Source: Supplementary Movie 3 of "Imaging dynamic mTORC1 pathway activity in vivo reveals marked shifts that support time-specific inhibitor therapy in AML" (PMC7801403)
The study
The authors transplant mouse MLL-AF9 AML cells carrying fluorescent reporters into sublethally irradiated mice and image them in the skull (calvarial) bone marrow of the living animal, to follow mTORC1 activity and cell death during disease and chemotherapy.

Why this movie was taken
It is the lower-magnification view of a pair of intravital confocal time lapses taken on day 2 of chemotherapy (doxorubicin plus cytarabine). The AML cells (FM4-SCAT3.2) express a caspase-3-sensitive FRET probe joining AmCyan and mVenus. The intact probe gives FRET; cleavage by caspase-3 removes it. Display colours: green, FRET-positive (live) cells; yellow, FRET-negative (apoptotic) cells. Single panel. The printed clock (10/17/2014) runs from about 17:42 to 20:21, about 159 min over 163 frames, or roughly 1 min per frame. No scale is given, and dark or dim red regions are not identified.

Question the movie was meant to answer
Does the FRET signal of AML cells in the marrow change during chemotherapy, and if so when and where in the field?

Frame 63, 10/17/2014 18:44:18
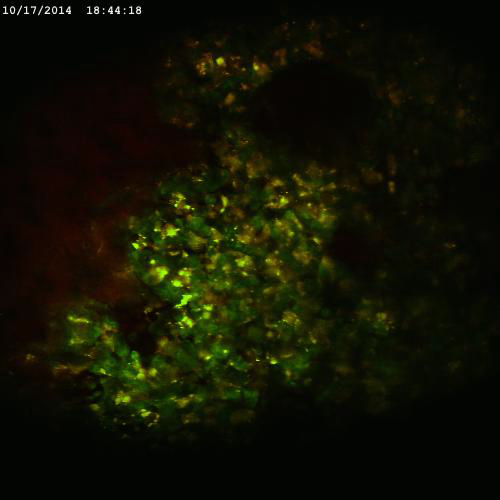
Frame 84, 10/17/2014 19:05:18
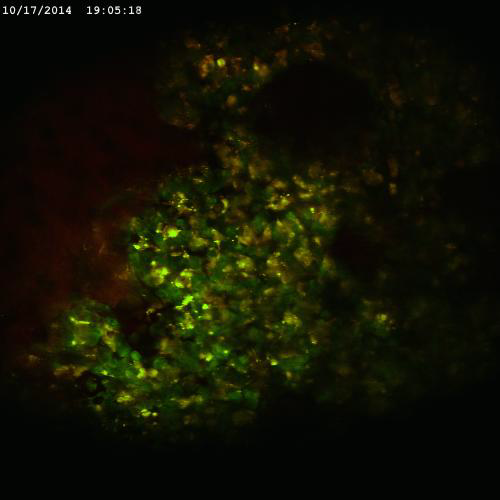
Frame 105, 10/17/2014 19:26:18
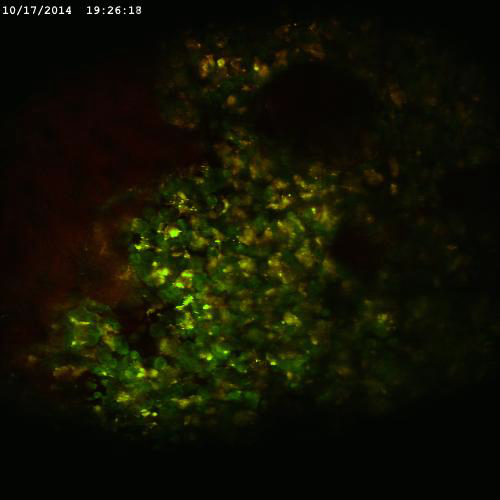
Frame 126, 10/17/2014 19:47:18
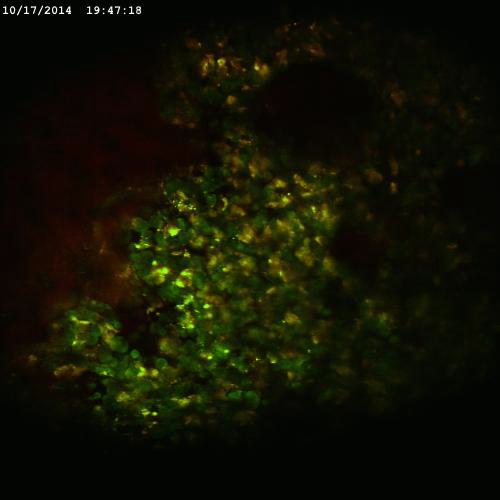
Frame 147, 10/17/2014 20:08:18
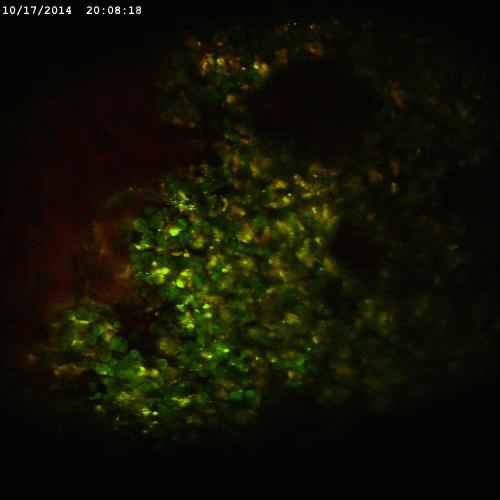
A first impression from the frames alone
A single blast loses FRET over about ten minutes while its intact neighbour does not. Seen: a round cell that was stable for an hour shifts toward FRET-negative from 18:44 to 18:55, strongest on the side facing the clump. It then looks smaller and stays shifted, with a slight late drift back. Known: caspase-3 cleavage of a linker probe is fast and irreversible. Inference: this is the best candidate for a death caught in progress. The contact-side bias is unexpected, because a soluble cleaved probe should mix through a cell within seconds. The bias therefore suggests overlap or engulfment of the blast by the clump, rather than cleavage starting at the contact.

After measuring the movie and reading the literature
A leukemia cell dying on camera, already published
One leukemia cell in the marrow switches its death sensor over about eight minutes, nearly at once across the cell, and the authors already show and plot this very cell as their example of cell death in the living animal.

The decisive tests (z-stack, raw channels, uncleavable probe, macrophage marker) cannot be run here, so the cause is inferred from one cell in one recording. That cell is the authors' own example.

After drift correction it lies near x 197, y 224. Its AmCyan/FRET ratio stays near 0.45 for an hour, then doubles to 0.9, with midpoint at frame 66.8 and a 10-90% time of 8.5 min. AmCyan rises while FRET falls. Among 62 green reference discs the same measure has SD 0.10; this cell scores 0.64. Regional colour and drift are steady. Sharpness does dip briefly at frame 64, just before the step, but it recovers at once and the change stays.

What separates cleavage from overlap is whether the change sweeps. In 2 of 2 places where material seems to move in, one half switches about 5 min before the other. In this cell the largest half-to-half delay is 0.8 min at a fixed position and 1.6 min tracked, and along the clump axis 0.3 +/- 0.4 min. Red up with green down does not help, because the sweeping events show it too. The clump-side bias is largely an offset: an orange spot reached that edge about ten minutes before the switch, and the fractional change is no larger near the clump (0.58 against 0.65). I favour whole-cell cleavage with a clump blurred over one edge, at about 75%. This keeps the first reader's 'death caught in progress' but not its overlap reading; partial overlap remains possible.

Other parts of the observation weaken. Shrinkage is not measurable. The neighbour has a small transient of its own. The drift back is substantial, 0.90 to 0.69, through green rising while red holds. It tracks image sharpness (r = -0.64), so a focus change or another cell is likelier than reversal.

Movie 2 is a crop of this recording and no independent repeat. Movie 1 shows whole-cell switching in 4 of 4 selected cells in culture, sampled too coarsely for gradients.

Supplementary Fig. 5d arrows this cell and plots both channels, with the AmCyan jump at 60-75 min; the text cites it as in vivo apoptosis. Caspase FRET loss in single tumour cells in living mice is also known elsewhere. What remains is a caution: the plotted AmCyan rise at 40-60 min may reflect the neighbouring spot, and the plot ends before the ratio returns.

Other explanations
1) The clump slides over or engulfs an unchanged cell (first reader's reading): about 15%. For: an orange spot approaches the near edge first, that side stays redder, and the cell's ratio later partly returns. Against: a moving edge should sweep. 2 of 2 places where material appears to move in, (174,214) and (199,261), have half-to-half delays of up to 5.2 and 5.1 min, against 0.8-1.6 min here on the same measure. Those two were identified by eye, so this is a comparison and not a proof. 2) Cell leaves the plane and a FRET-negative cell replaces it: about 8%. For: sharpness dip at frame 64, slow local motion, late ratio tracking focus. Against: continuous outline through the switch, and persistence after sharpness recovers. 3) Field-wide drift, bleaching, display scaling or splicing: about 2%; regional ratio, shifts and frame differences are smooth. 4) Macrophage engulfment after death: cannot be tested, no marker.

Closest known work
Nearest: PMC7801403 (source, opened): same cell, same claim, plotted. PMC7681101 (opened): intravital caspase-3 FRET loss in single tumour cells killed by T cells, sustained low FRET in dead cells; different tissue and trigger. PMC3654962 (opened): intravital caspase-3 FRET imaging of tumours under docetaxel. PMC7556867 (opened): single-cell caspase-3 FRET in culture, 3-min frames. PMC3503975 (opened): a spatial lag of minutes for CASPASE-8 after a focal stimulus, so intracellular gradients are not impossible in principle; it concerns caspase-8 and not this probe. PMC6446728 (abstract only): AML intravital imaging under chemotherapy. Left as new: only technical cautions about the published trace.

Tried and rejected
Drift and field-wide colour change rejected. Contact-initiated cleavage: not supported; far-minus-near delay centred on 0.2 min over 40 jittered tracks, but the sampling is 1 min, so a gradient of seconds is untestable. Shrinkage by radial profile: not shown. R/G spatial correlation inside the cell is already 0.86 at frame 64, so it does not discriminate. Local colour signature (red up, green down): also present in the sweeping events, not discriminating. Movie 1 cannot test minute-scale gradients: about 55 distinct frames in 265, roughly 9 min apart if it spans 8 h; one of its four cells shows a side-to-side ratio range of 0.32 at its first red frame. Searches for the original SCAT papers returned nothing useful.

